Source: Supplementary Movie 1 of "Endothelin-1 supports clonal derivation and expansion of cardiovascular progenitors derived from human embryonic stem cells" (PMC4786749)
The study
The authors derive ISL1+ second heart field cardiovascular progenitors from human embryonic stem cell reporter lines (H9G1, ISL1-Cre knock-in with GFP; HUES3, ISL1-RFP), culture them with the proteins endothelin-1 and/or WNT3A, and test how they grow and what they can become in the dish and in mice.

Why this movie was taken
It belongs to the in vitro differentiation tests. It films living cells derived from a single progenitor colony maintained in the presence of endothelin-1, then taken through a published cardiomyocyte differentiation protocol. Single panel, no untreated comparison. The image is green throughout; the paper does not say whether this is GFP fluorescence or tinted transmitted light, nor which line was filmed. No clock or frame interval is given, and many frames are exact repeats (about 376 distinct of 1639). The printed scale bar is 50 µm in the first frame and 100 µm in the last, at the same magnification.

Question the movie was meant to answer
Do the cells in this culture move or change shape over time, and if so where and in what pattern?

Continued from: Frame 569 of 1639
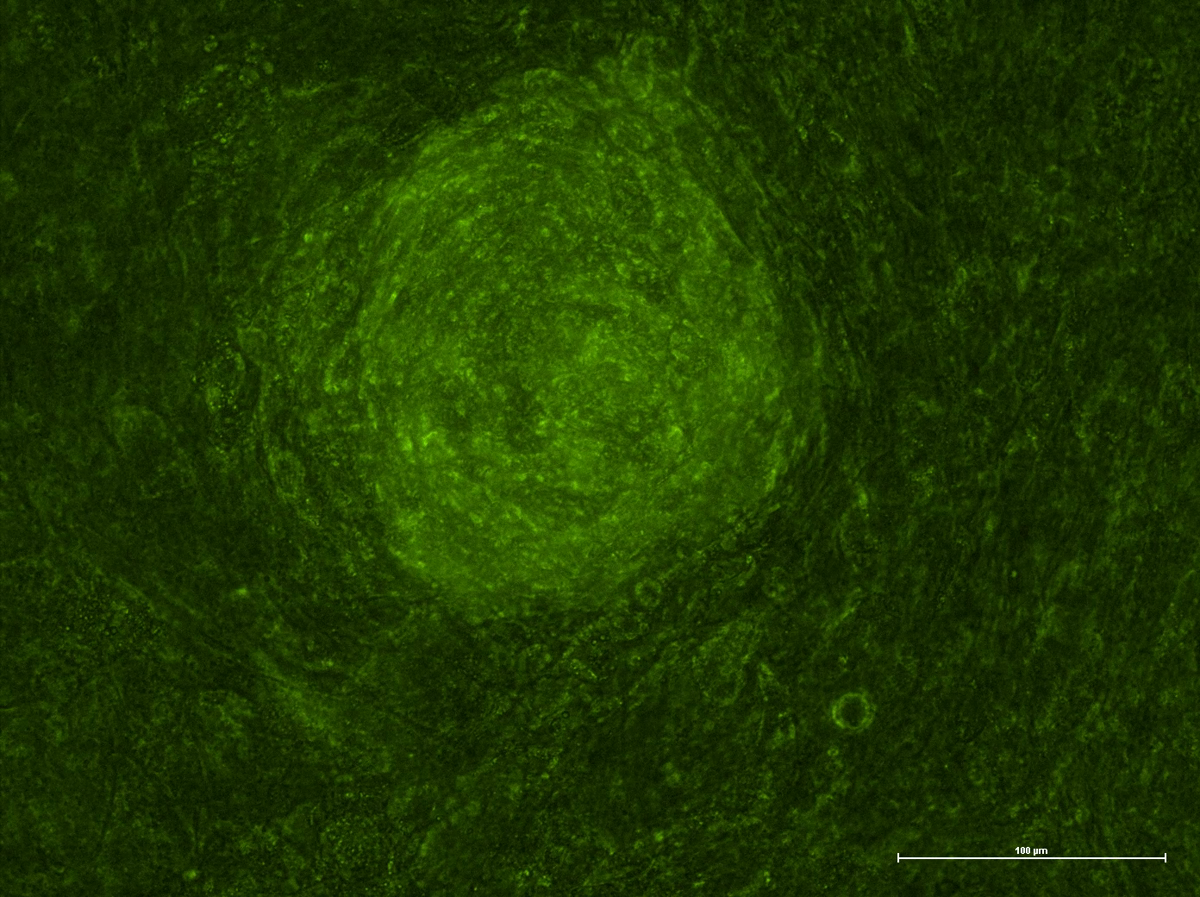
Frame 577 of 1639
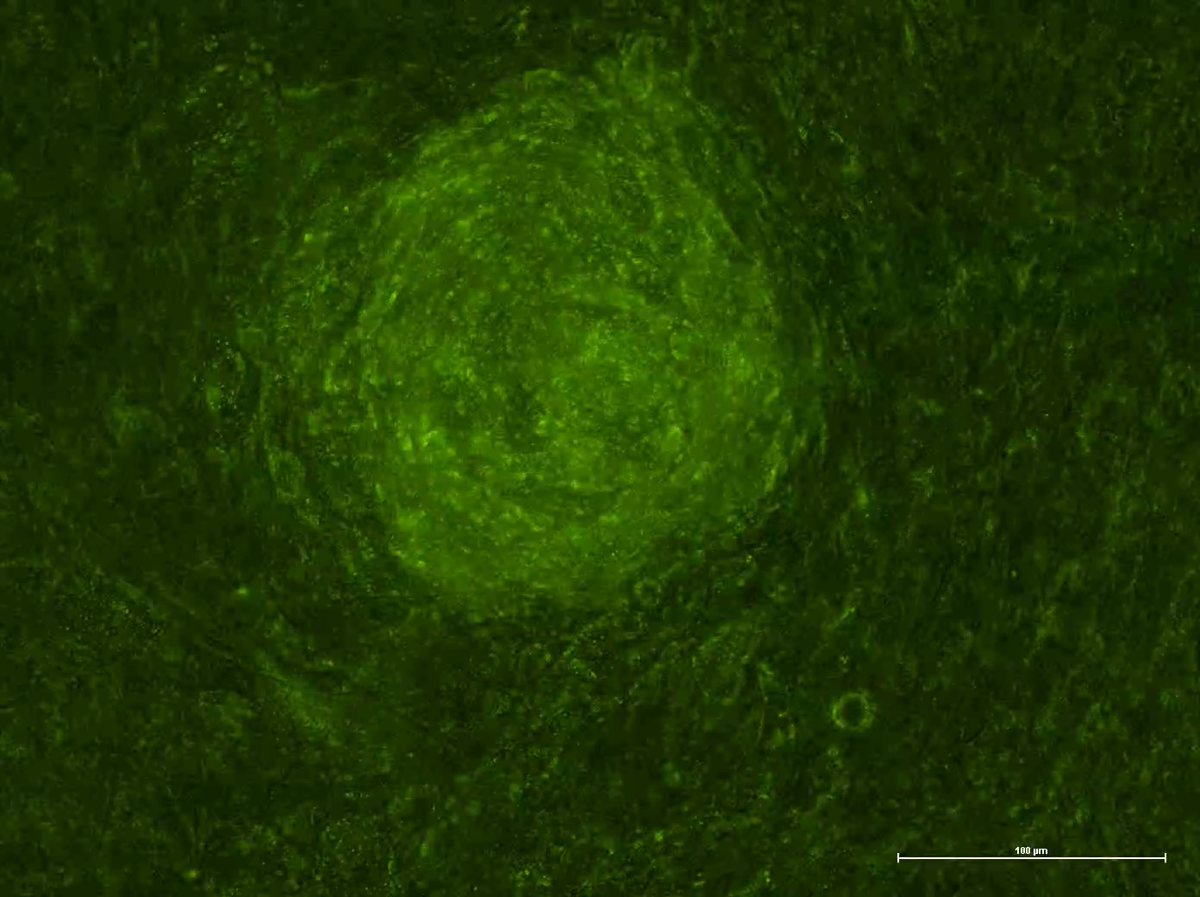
The third contraction continues toward its peak. Over these few frames the mound goes from about 70% to about 85% of full shortening, with the margin beside the small ring-shaped body moving inward by a further 0.2 µm and the opposite margin still converging on it.

The two sides move together, with no delay that can be resolved. That fits electrical coupling: paced sheets of human stem-cell-derived cardiomyocytes conduct at about 0.2 m/s (PMC7511828), so a wave would cross this mound in about a millisecond, too brief to separate here. Synchrony therefore cannot reveal where the beat starts.

The slightly softer granular texture affects the sheet as well, so it does not report a calcium or reporter change.

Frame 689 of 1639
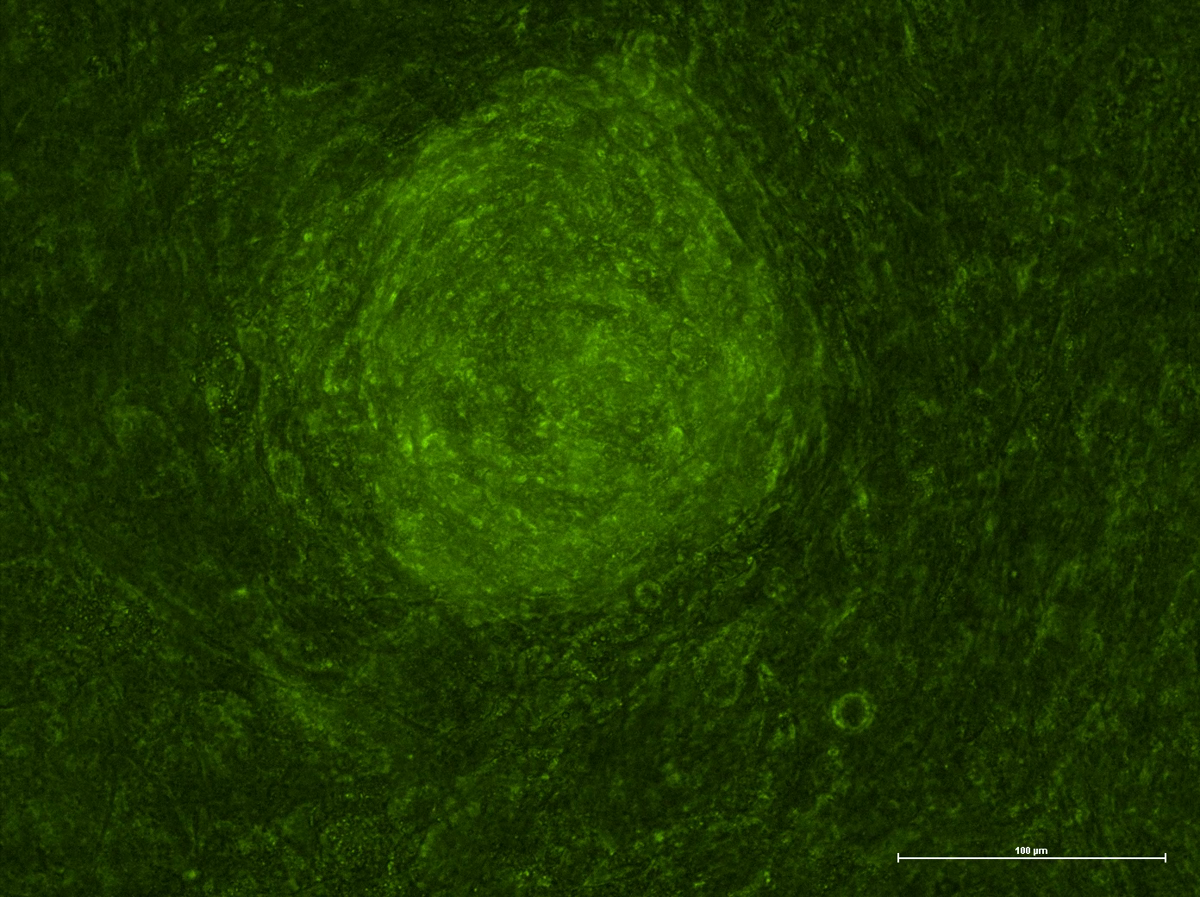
The third contraction peaks at about frame 585 and the mound then relaxes, close to its resting length by the end. The margins move outward again in step, and the rim cells, central cleft and granular cells regain their earlier spacing with no neighbour exchange. The small ring-shaped body at the margin rides back out with the tissue; the larger one out in the sheet never moved.

The cycle is asymmetric: the main shortening takes about 30 frames, but relaxation takes nearly twice as long. That shape is familiar from heart muscle, where calcium is released quickly and cleared more slowly while the elastic surroundings re-extend the cells. Slow calcium removal in immature cardiomyocytes could lengthen this phase, but without a frame interval or a calcium reporter that is a guess, and smooth muscle is not excluded.

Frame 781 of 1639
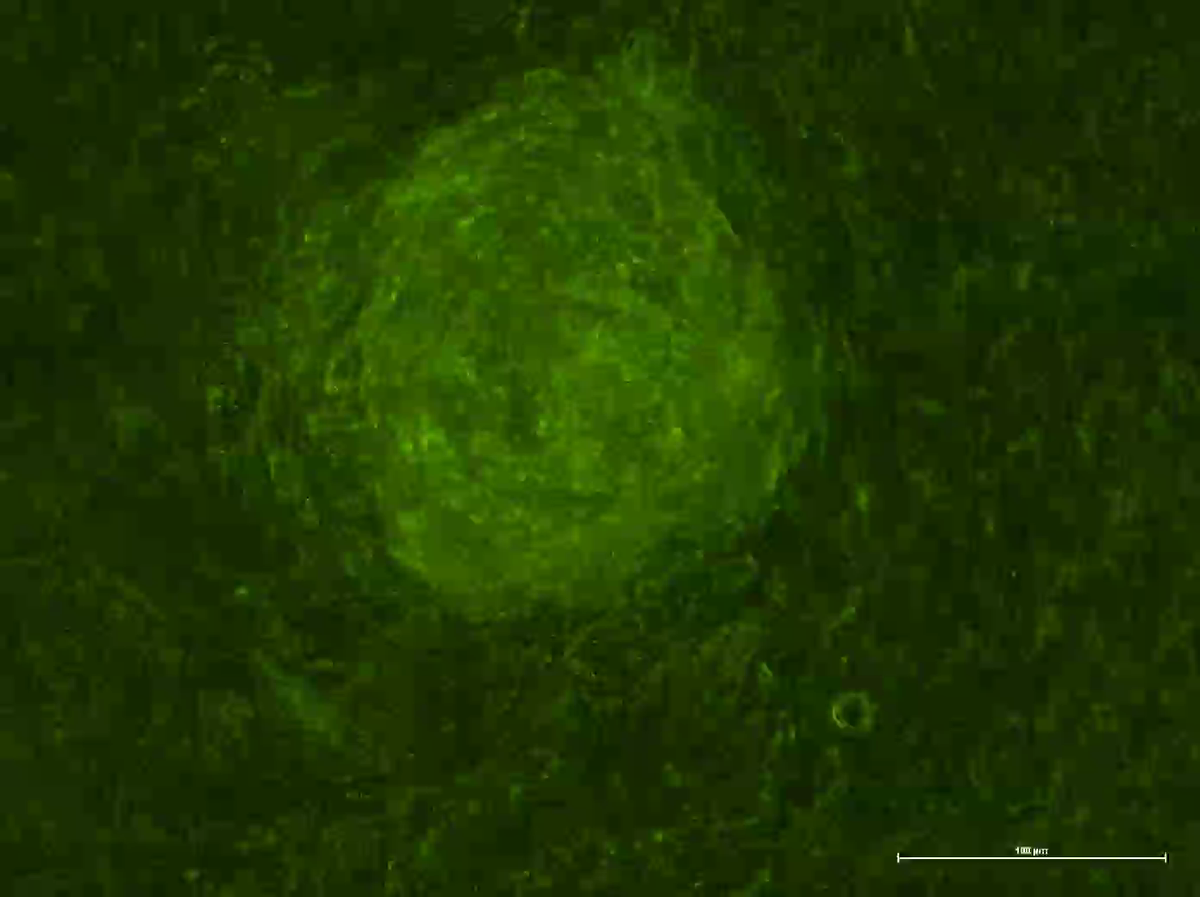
A fourth beat follows almost at once. Shortening starts near frame 705, about 157 frames after the third onset, peaks near frame 740, and is partly undone by the end, with about 70% still remaining. Cells on the side of the marginal ring-shaped body and those at the opposite margin again converge, while the far sheet stays still.

This beat begins before the mound has fully lengthened, with roughly a tenth of the previous contraction left, yet it reaches about the same shortest length. Relaxation is therefore running into the next excitation, so a faster rhythm costs the tissue some of its resting length more than its peak shortening.

The dark cleft and the granular cells beside it are carried inward by a little under 1 µm with their surroundings. The loss of outlines at the end is compression, not part of the beat.

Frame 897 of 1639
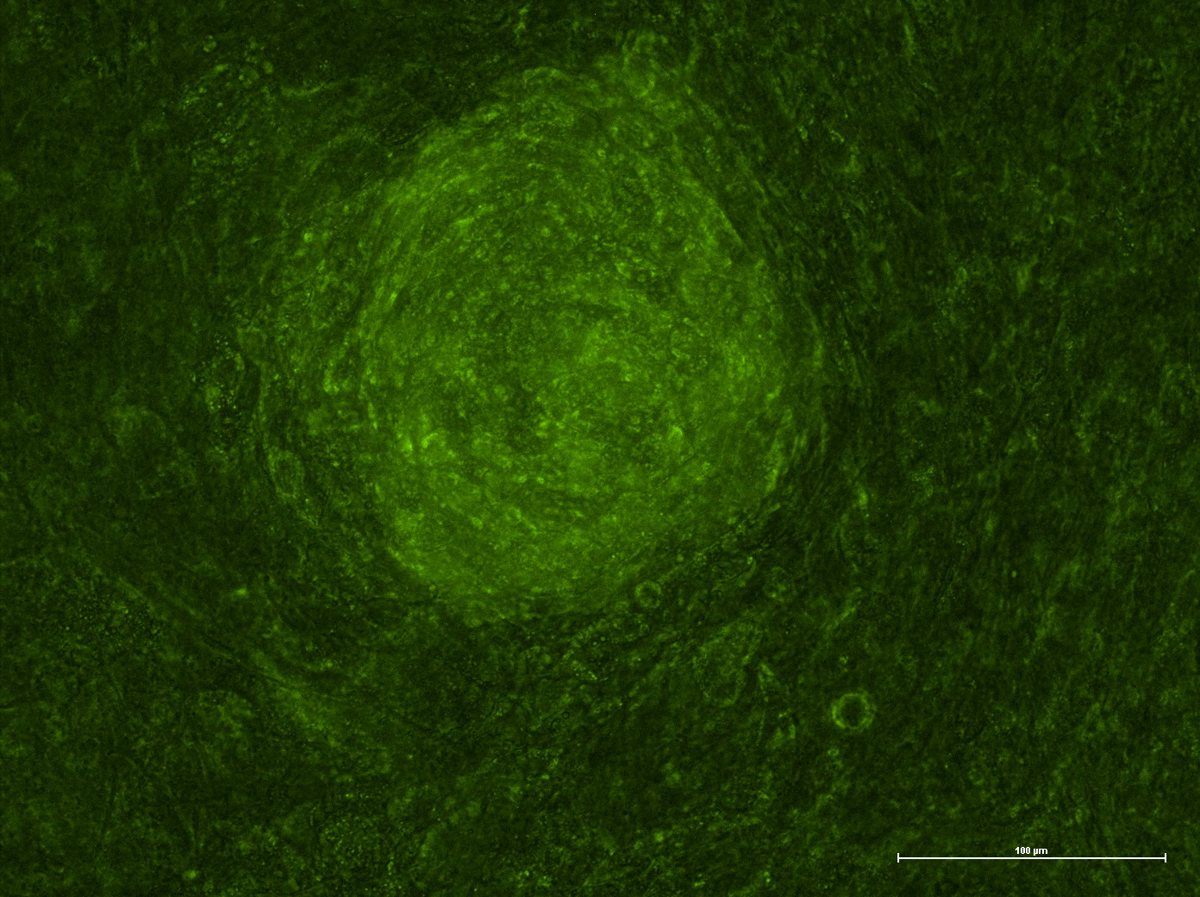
The mound relaxes from the fourth beat and comes to rest. Half of the contraction is gone by about frame 792, and the margins creep outward until near frame 880, after which they hold still. The rim cells, the cleft and its granular neighbours end where they were in earlier pauses, so four beats have left no lasting rearrangement.

This time relaxation is allowed to finish, because no new beat interrupts it. In mouse embryos, calcium oscillations begin in the forming heart before visible beating, and contraction starts as sarcomeres assemble (PMC5059139). If the cells here are cardiomyocytes, they are past that silent stage, since excitation already produces shortening. Their exact maturity cannot be judged from motion.

The cleft's changing definition is explained by tissue moving and by image texture, and not by cells parting there.

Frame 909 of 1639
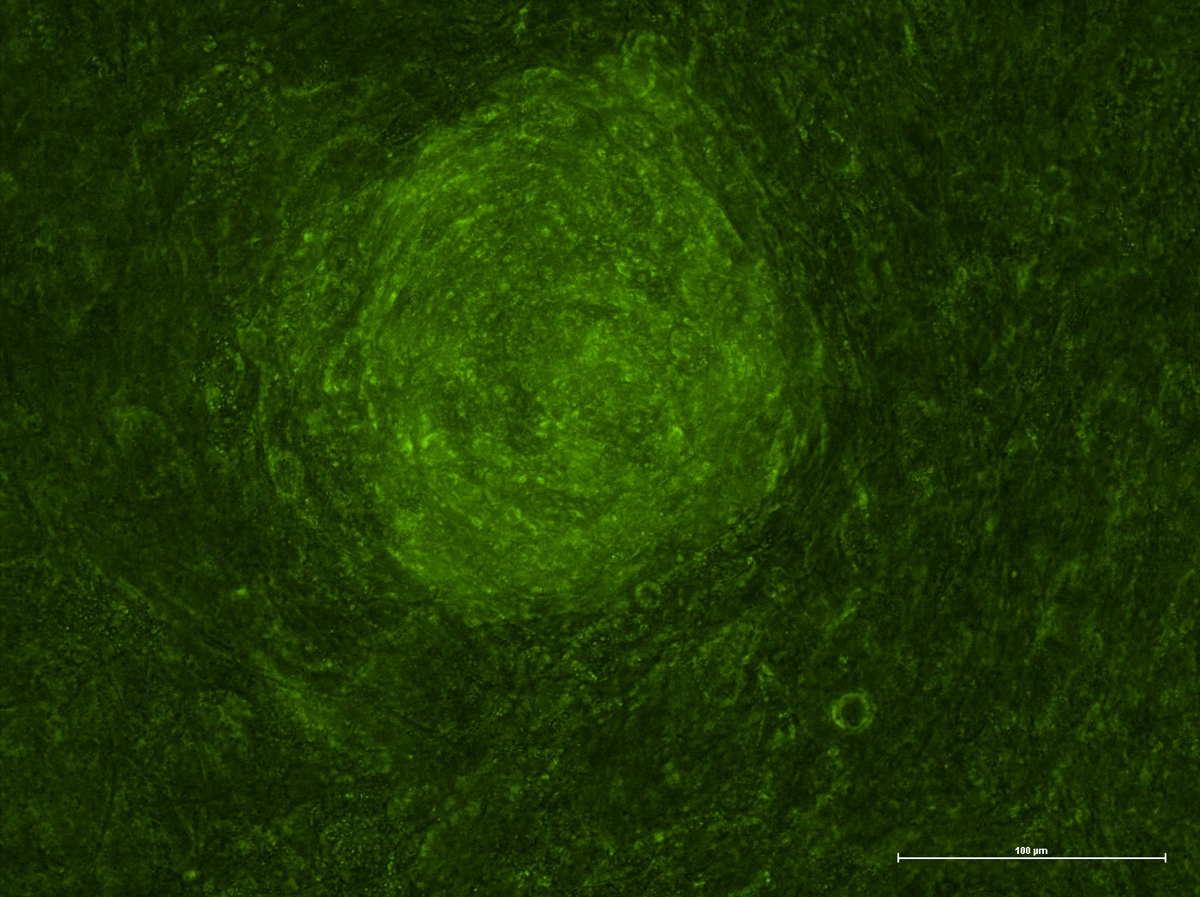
The mound rests at its fully relaxed length, with neither margin moving inward across this short stretch. The ring-shaped body at the margin, the rim cells and the central cleft hold their places, and the brief compression blur hides no displacement that lasts beyond it.

This is a pause between beats and not evidence of inactivity. If cardiomyocytes drive the rhythm, cytosolic calcium should now be low and tropomyosin should be blocking myosin's access to actin, while pacemaker-like cells depolarise toward threshold. None of that is visible directly.

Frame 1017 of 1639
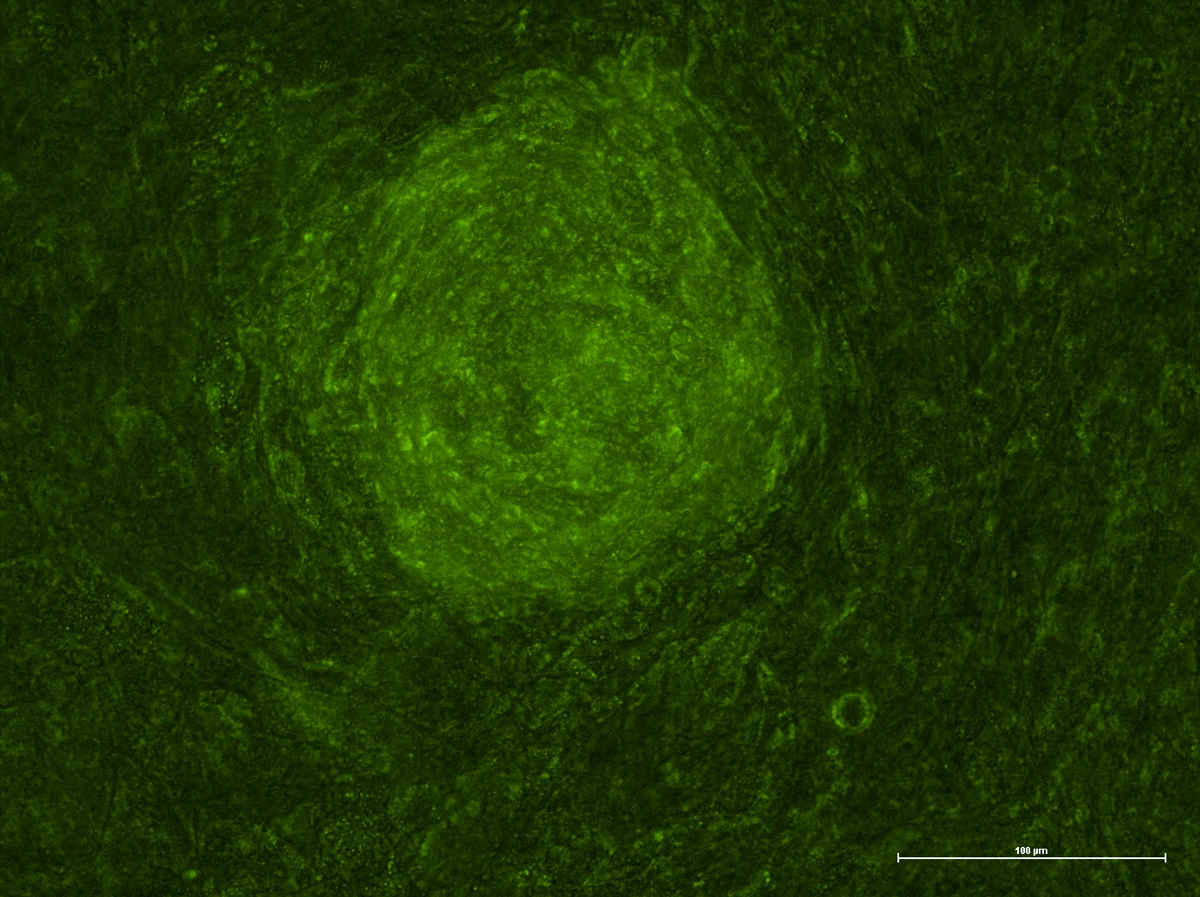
The pause ends in a fifth beat. The mound holds its resting length until about frame 950, then shortens, is shortest near frame 1000, and has only started to relax at the end. The onset comes about 250 frames after the fourth, so a long interval has followed two short ones.

The margin beside the small ring-shaped body is again drawn inward by about 1.3 µm, the ring by about 0.8 µm, and the opposite margin by nearly 1 µm. The force is clearly not isometric, but the shortening is small: about 1–1.5% across the mound along its main axis of movement. Cardiomyocytes embedded in a dense, adherent mound may develop much of their force against stiff matrix and passive neighbours, or only some of the cells may contract; the movie cannot tell these apart. The cells keep their neighbours throughout.

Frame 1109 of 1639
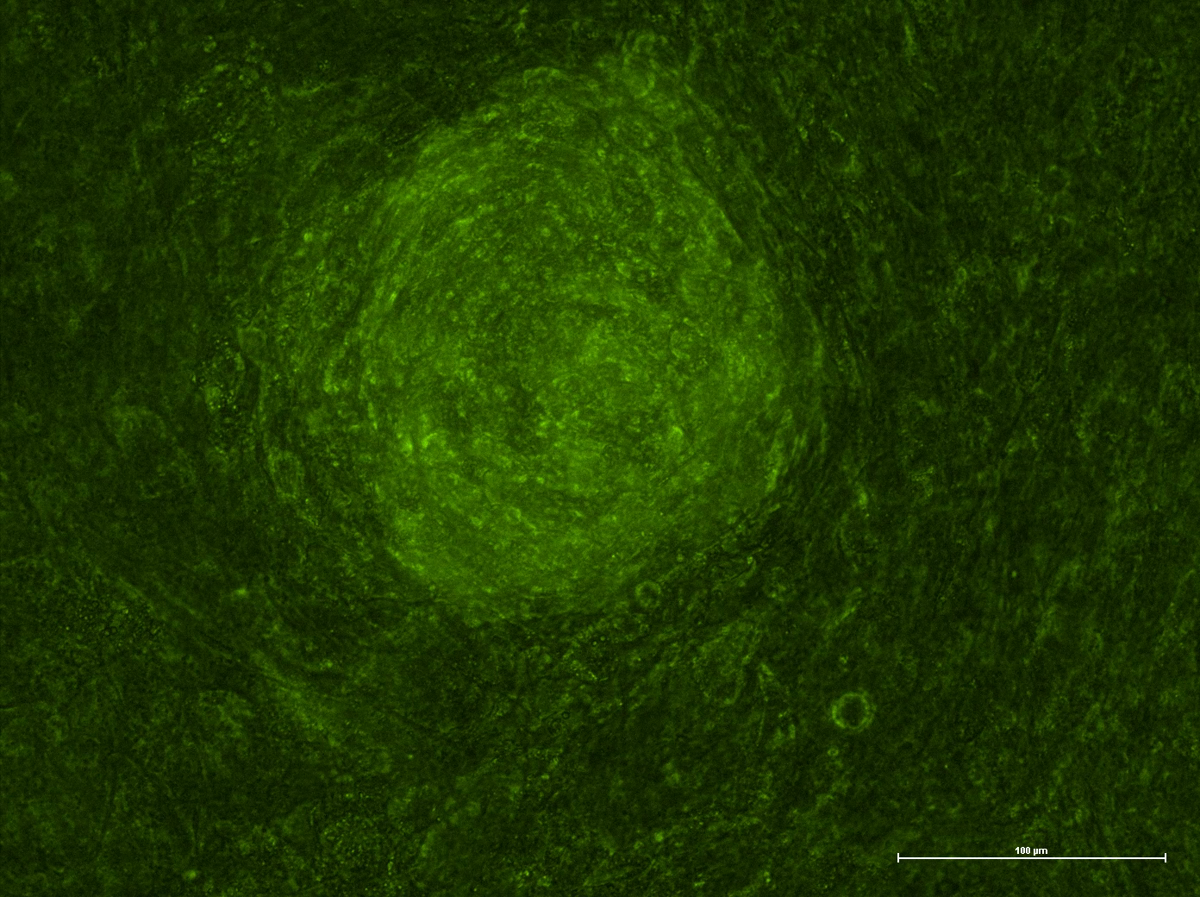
The mound relaxes from the fifth beat. It goes from more than four-fifths contracted to nearly its resting length, passing half-way near frame 1044 and then slowing. Both margins move outward together, and the rim cells, granular cells and marginal ring-shaped body recover their earlier spacing. Such faithful return shows that junctions and matrix adhesions store the deformation elastically, with no slipping or neighbour exchange that can be seen.

The cells also show no recognisable division: none visibly rounds up and splits into two. Endothelin-1 was used to expand the progenitors, and differentiating cardiomyocytes generally divide less as they mature, but that contrast cannot be tested here. Mitosis takes roughly an hour, this interval may last only seconds, and the packed mound would hide many dividing cells.

